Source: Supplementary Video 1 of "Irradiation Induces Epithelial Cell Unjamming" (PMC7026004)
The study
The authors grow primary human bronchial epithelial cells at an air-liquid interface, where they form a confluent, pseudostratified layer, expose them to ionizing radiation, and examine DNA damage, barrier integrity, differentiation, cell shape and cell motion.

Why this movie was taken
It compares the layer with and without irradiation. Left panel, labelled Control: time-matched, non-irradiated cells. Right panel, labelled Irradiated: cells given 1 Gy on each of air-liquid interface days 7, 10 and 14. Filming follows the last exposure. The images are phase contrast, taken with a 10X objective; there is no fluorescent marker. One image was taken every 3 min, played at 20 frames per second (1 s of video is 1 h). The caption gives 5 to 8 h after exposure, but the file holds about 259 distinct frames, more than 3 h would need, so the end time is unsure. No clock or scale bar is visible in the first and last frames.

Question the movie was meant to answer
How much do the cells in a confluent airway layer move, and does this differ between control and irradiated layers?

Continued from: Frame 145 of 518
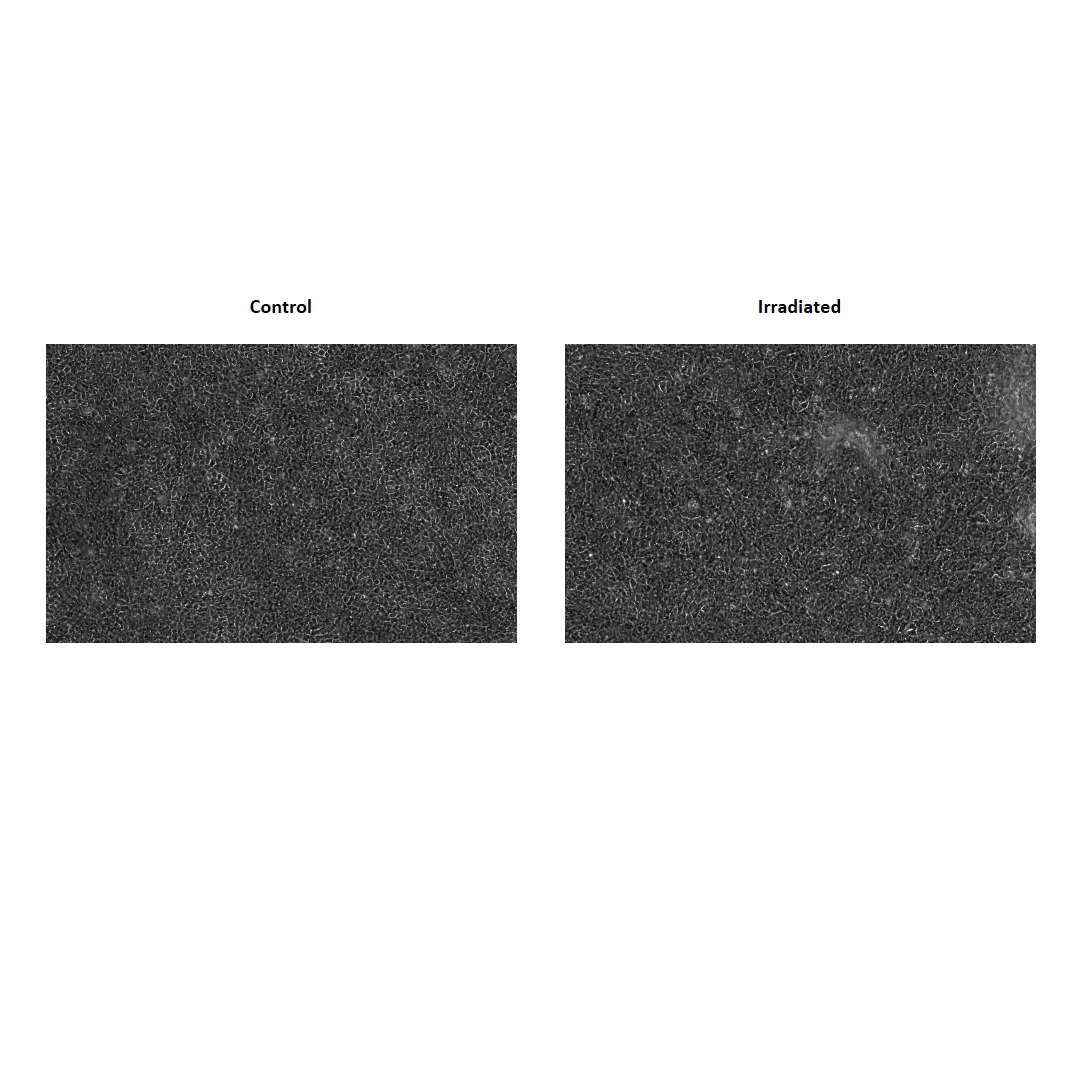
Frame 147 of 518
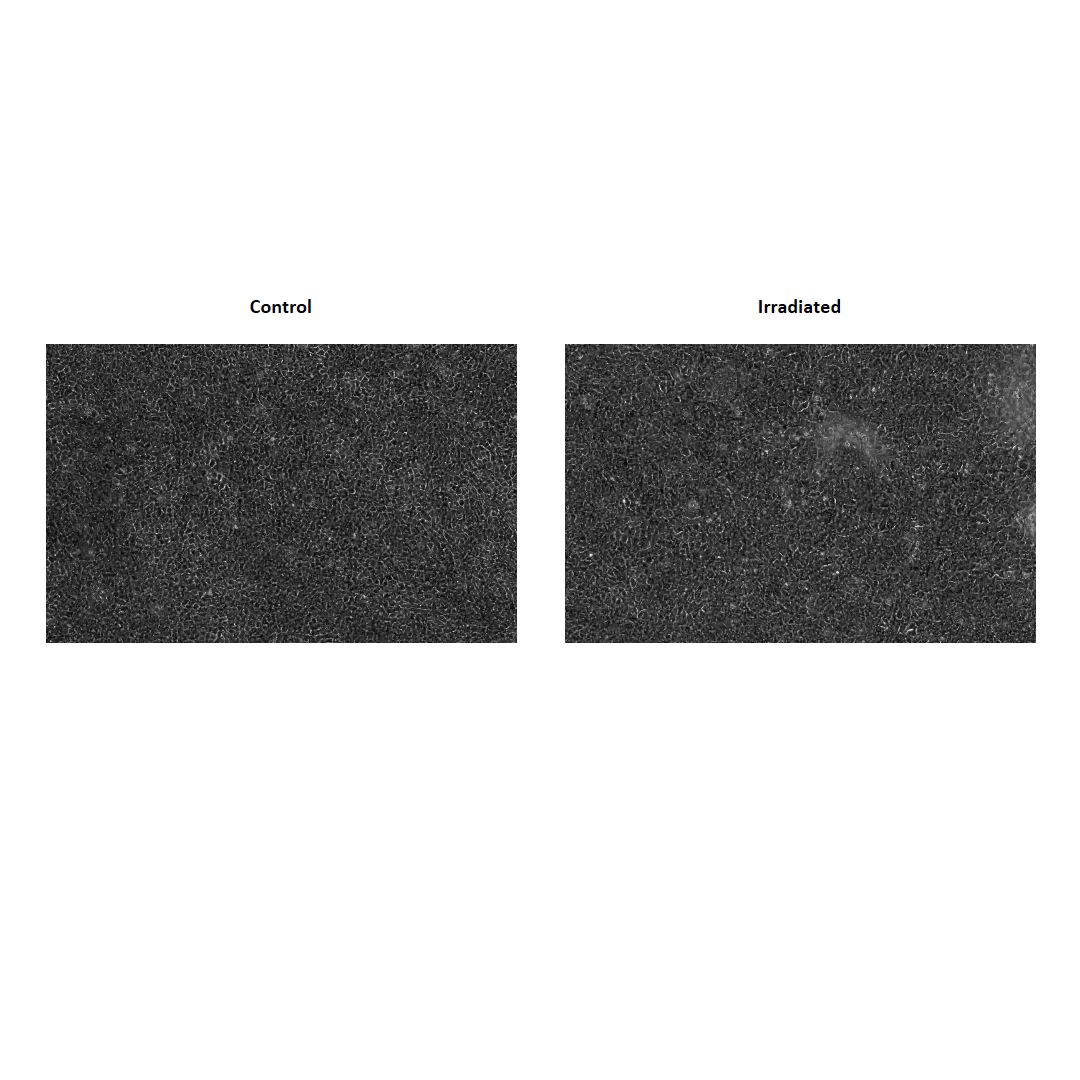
Neither layer visibly rearranges in what is probably one 3 min step. The control cells keep the same neighbours as far as they can be followed: the cluster of larger, bright-bordered cells and the isolated bright bodies hold their spacing, while borders dim slightly across the sheet. A jammed epithelium would look like this, but so would a slowly flowing one over so short a time.

The irradiated cells keep their arch, edge haze and specks in place. Their borders soften across the sheet at the same moment as the control's, so a slight focus, exposure or compression change is likelier than cells or mucus reshaping. The rounded body among the irradiated cells persists at its site, but one image cannot show whether it is a cell rounding up or material on the surface.

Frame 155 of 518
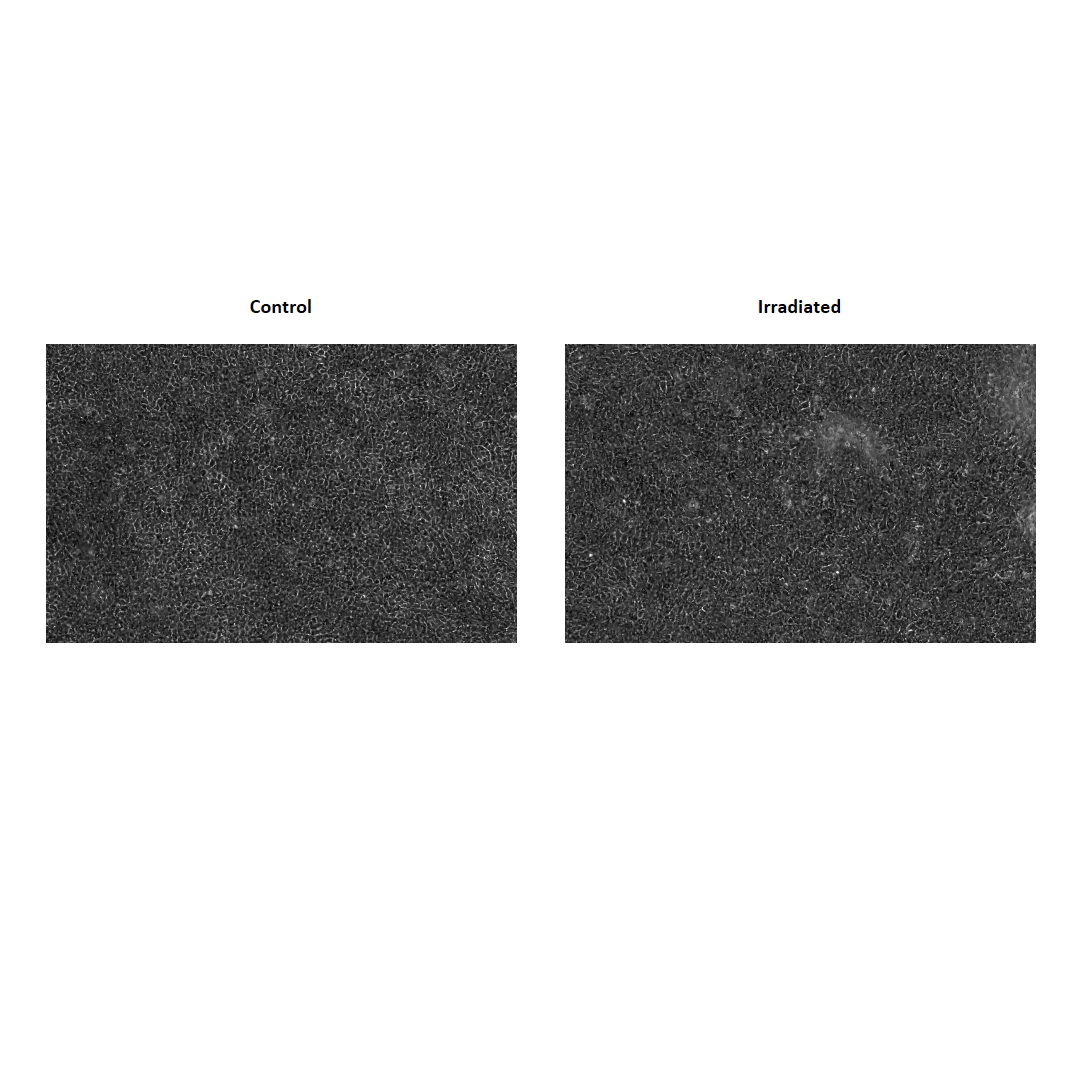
Neither layer visibly rearranges over about 15 min. The control cells keep their neighbours as far as they can be followed: the cluster of larger, bright-bordered cells and the isolated bright bodies hold their spacing. Their borders regain contrast across the sheet without shifting, again more like focus or exposure than junction contraction.

The irradiated cells keep their specks, edge haze and arch in place, and their fastest groups advance only about a seventh of a cell width, too little to see by eye. The rounded body among them is still there and brightening. A cell being squeezed out by its neighbours could look like this as it rounds and rises, though a droplet settling on the surface is not excluded.

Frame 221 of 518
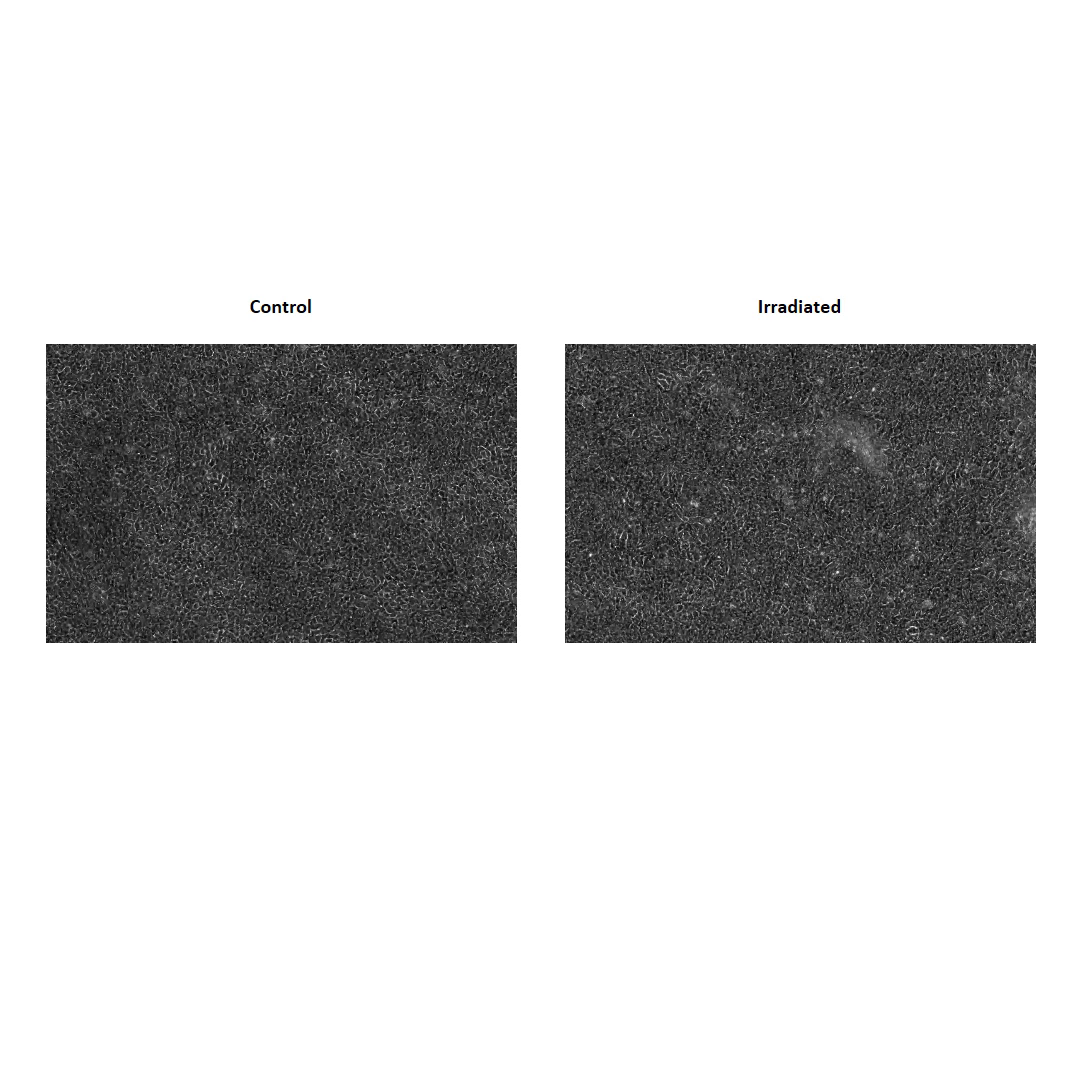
The irradiated layer keeps flowing over about 2.25 h, and some of its streams change course. A band of cells below the arch moves toward it, the fastest covering about one cell width, and a group far from the arch that had moved toward one side now comes back the other way. Specks beside them stay fixed. Such reversals suggest that the sheet is pulled back and forth by changing tensions in its junctions rather than led by one steady front, as expected where no free edge gives a direction. The control cells shift by less than about a sixth of a width.

The haze at the edge of view fades, leaving a small patch, and the arch dims before one limb brightens as the other thins, probably mucus thinning in place. The haze's retreat makes lasting crowding there less likely.

The rounded body shrinks into a compact, bright, two-lobed form and stays. A dying cell that rounds, is squeezed out and condenses would look like this. Elsewhere, a group of cells gains bold, wide outlines, perhaps by spreading or rising into focus.

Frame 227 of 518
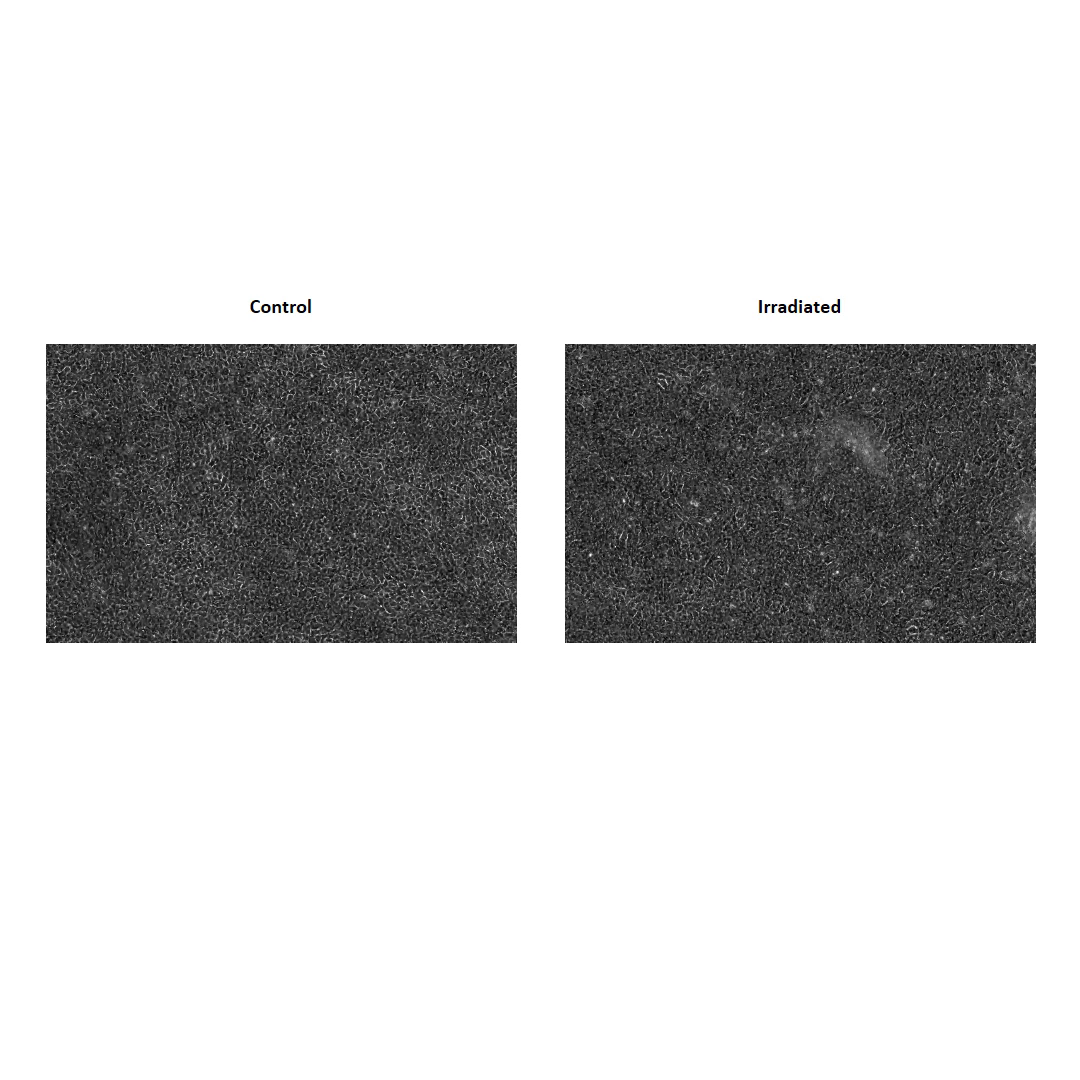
Neither layer visibly rearranges over about 12 min. The control cells keep their neighbours as far as they can be followed, with the cluster of larger cells and the isolated bright bodies holding their spacing. Their borders brighten over much of the sheet without shifting, which again fits focus or exposure better than junction contraction.

The irradiated cells keep their specks, arch and small edge patch in place, and their fastest group advances only about a quarter of a cell width. The group with bold, wide outlines stays put, but its outlines look thinner, so part of that boldness may have been focus rather than cells spreading or rising. The compact, two-lobed bright body persists unchanged. Its persistence fits a dead cell stuck to the surface, which weak or absent mucus clearance would leave in place, though debris would do the same.

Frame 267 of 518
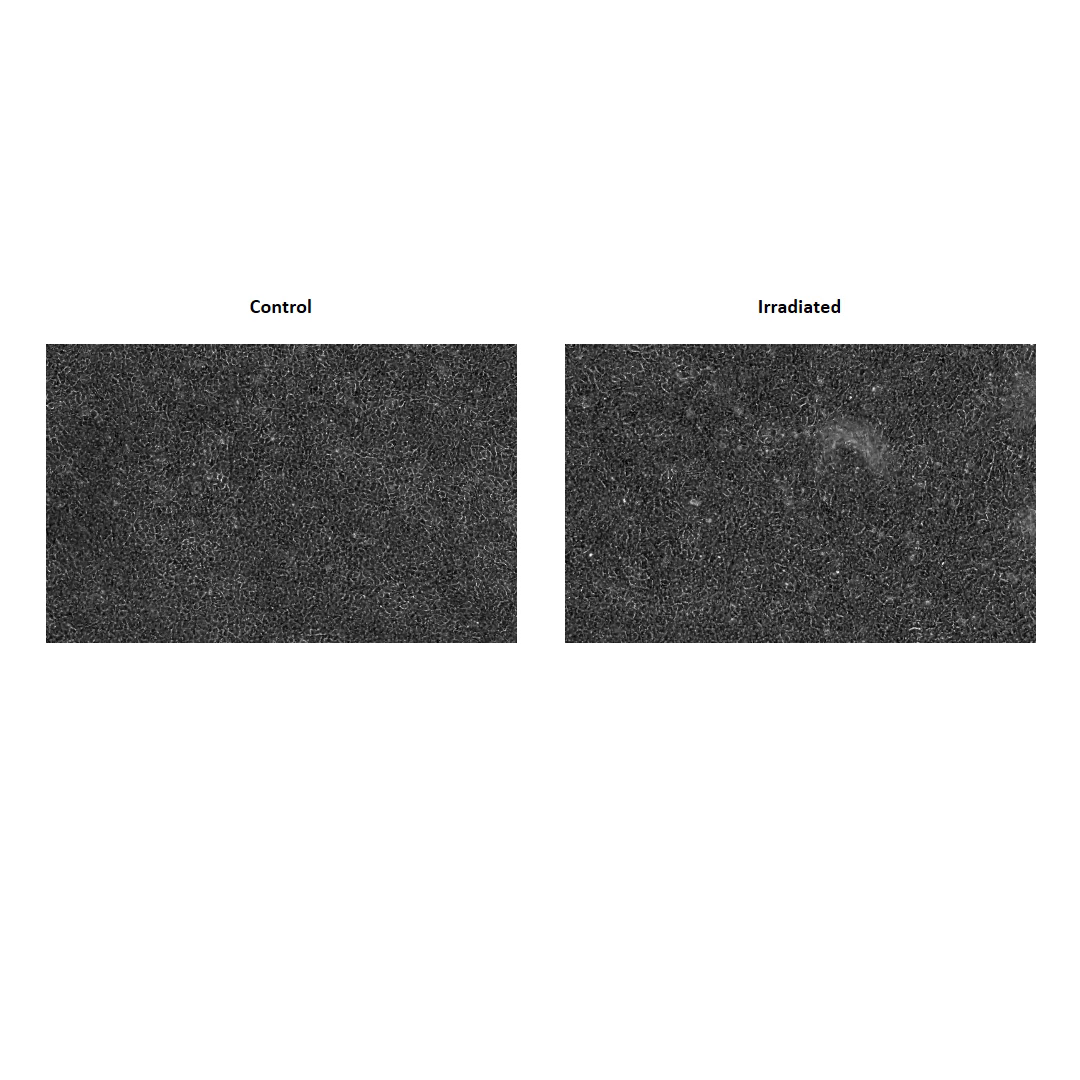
The irradiated layer still flows over about 80 min, but in fewer places. The clearest group lies near the edge patch, and another far from the arch continues its return; the fastest cells cover about two thirds of a cell width while specks hold their places. Much of the change in its border streaks is therefore cells carrying their borders along, with focus adding to it. The control cells shift by only about a tenth of a width.

The bold outlines far from the arch break up about midway, so any spreading or lifting there was temporary. The edge patch fades as a faint haze reappears farther along that edge; these opposite changes argue against one uniform focus shift and again favour mucus redistributing in place.

The control layer has one local event of its own: a ring just under two cells wide gradually emerges near its larger, bright-bordered cells. A cell rounding or rising above its neighbours, or a droplet, could produce it, and the mosaic around it does not move.

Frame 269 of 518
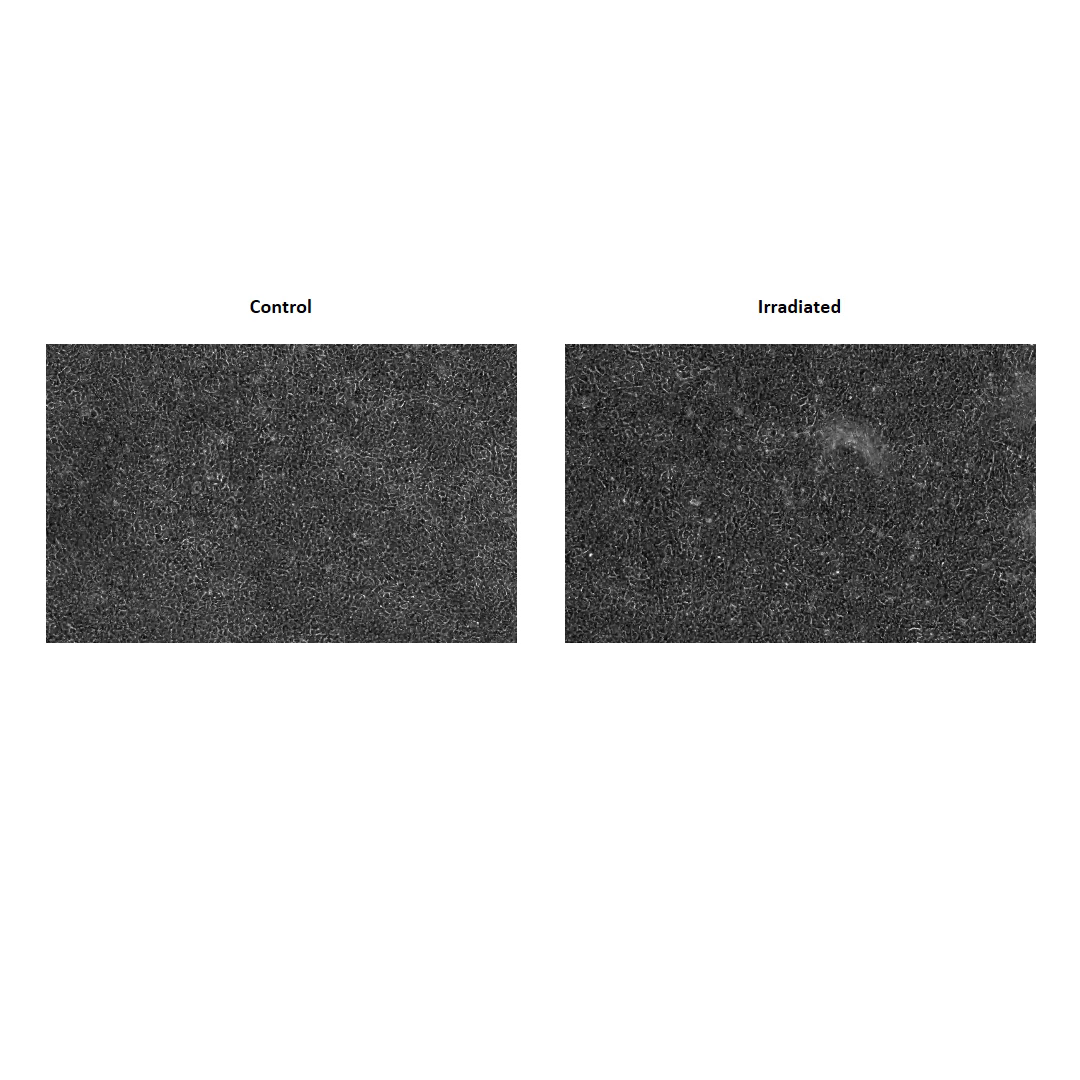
Neither layer visibly rearranges in what is probably one 3 min step. The control cells keep their neighbours as far as they can be followed: the cluster of larger, bright-bordered cells and the isolated bright bodies hold their spacing. Their borders brighten over much of the sheet without shifting, again more like focus or exposure than junction contraction.

The irradiated cells keep their specks, edge haze and arch in place. Even the groups that have been flowing would move only a few hundredths of a cell width here, so this step says nothing about whether they have slowed.

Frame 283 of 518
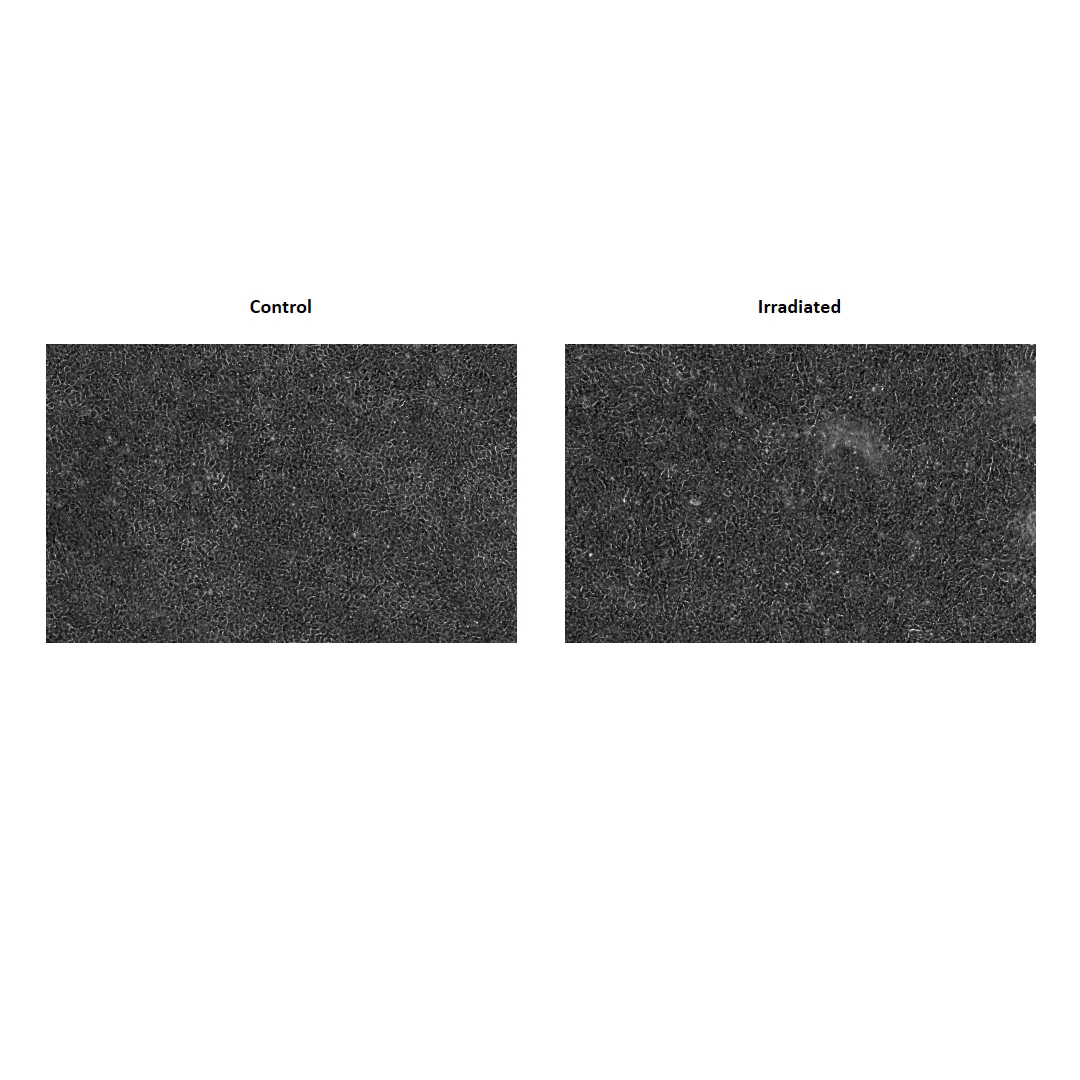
The irradiated layer drifts only slightly over about 30 min: its fastest groups advance about a fifth of a cell width and most cells far less, while the control cells stay within a tenth. At the speeds of the preceding hours this is what a continuing slow flow would give.

The arch's two limbs come to look more alike, and the small patch at the edge of view becomes brighter and sharper, with specks fixed between them. Mucus redistributing in place still fits, although a fold shifting slightly through focus would look similar.

Many irradiated cell borders lose their bold streaks and blend into a finer mesh. Cells would hardly reshape across a whole sheet this fast, so focus or exposure is the likelier cause of that change.

The control cells keep their larger, bright-bordered cluster and bright bodies in place as contrast softens, and the new ring among them grows clearer.

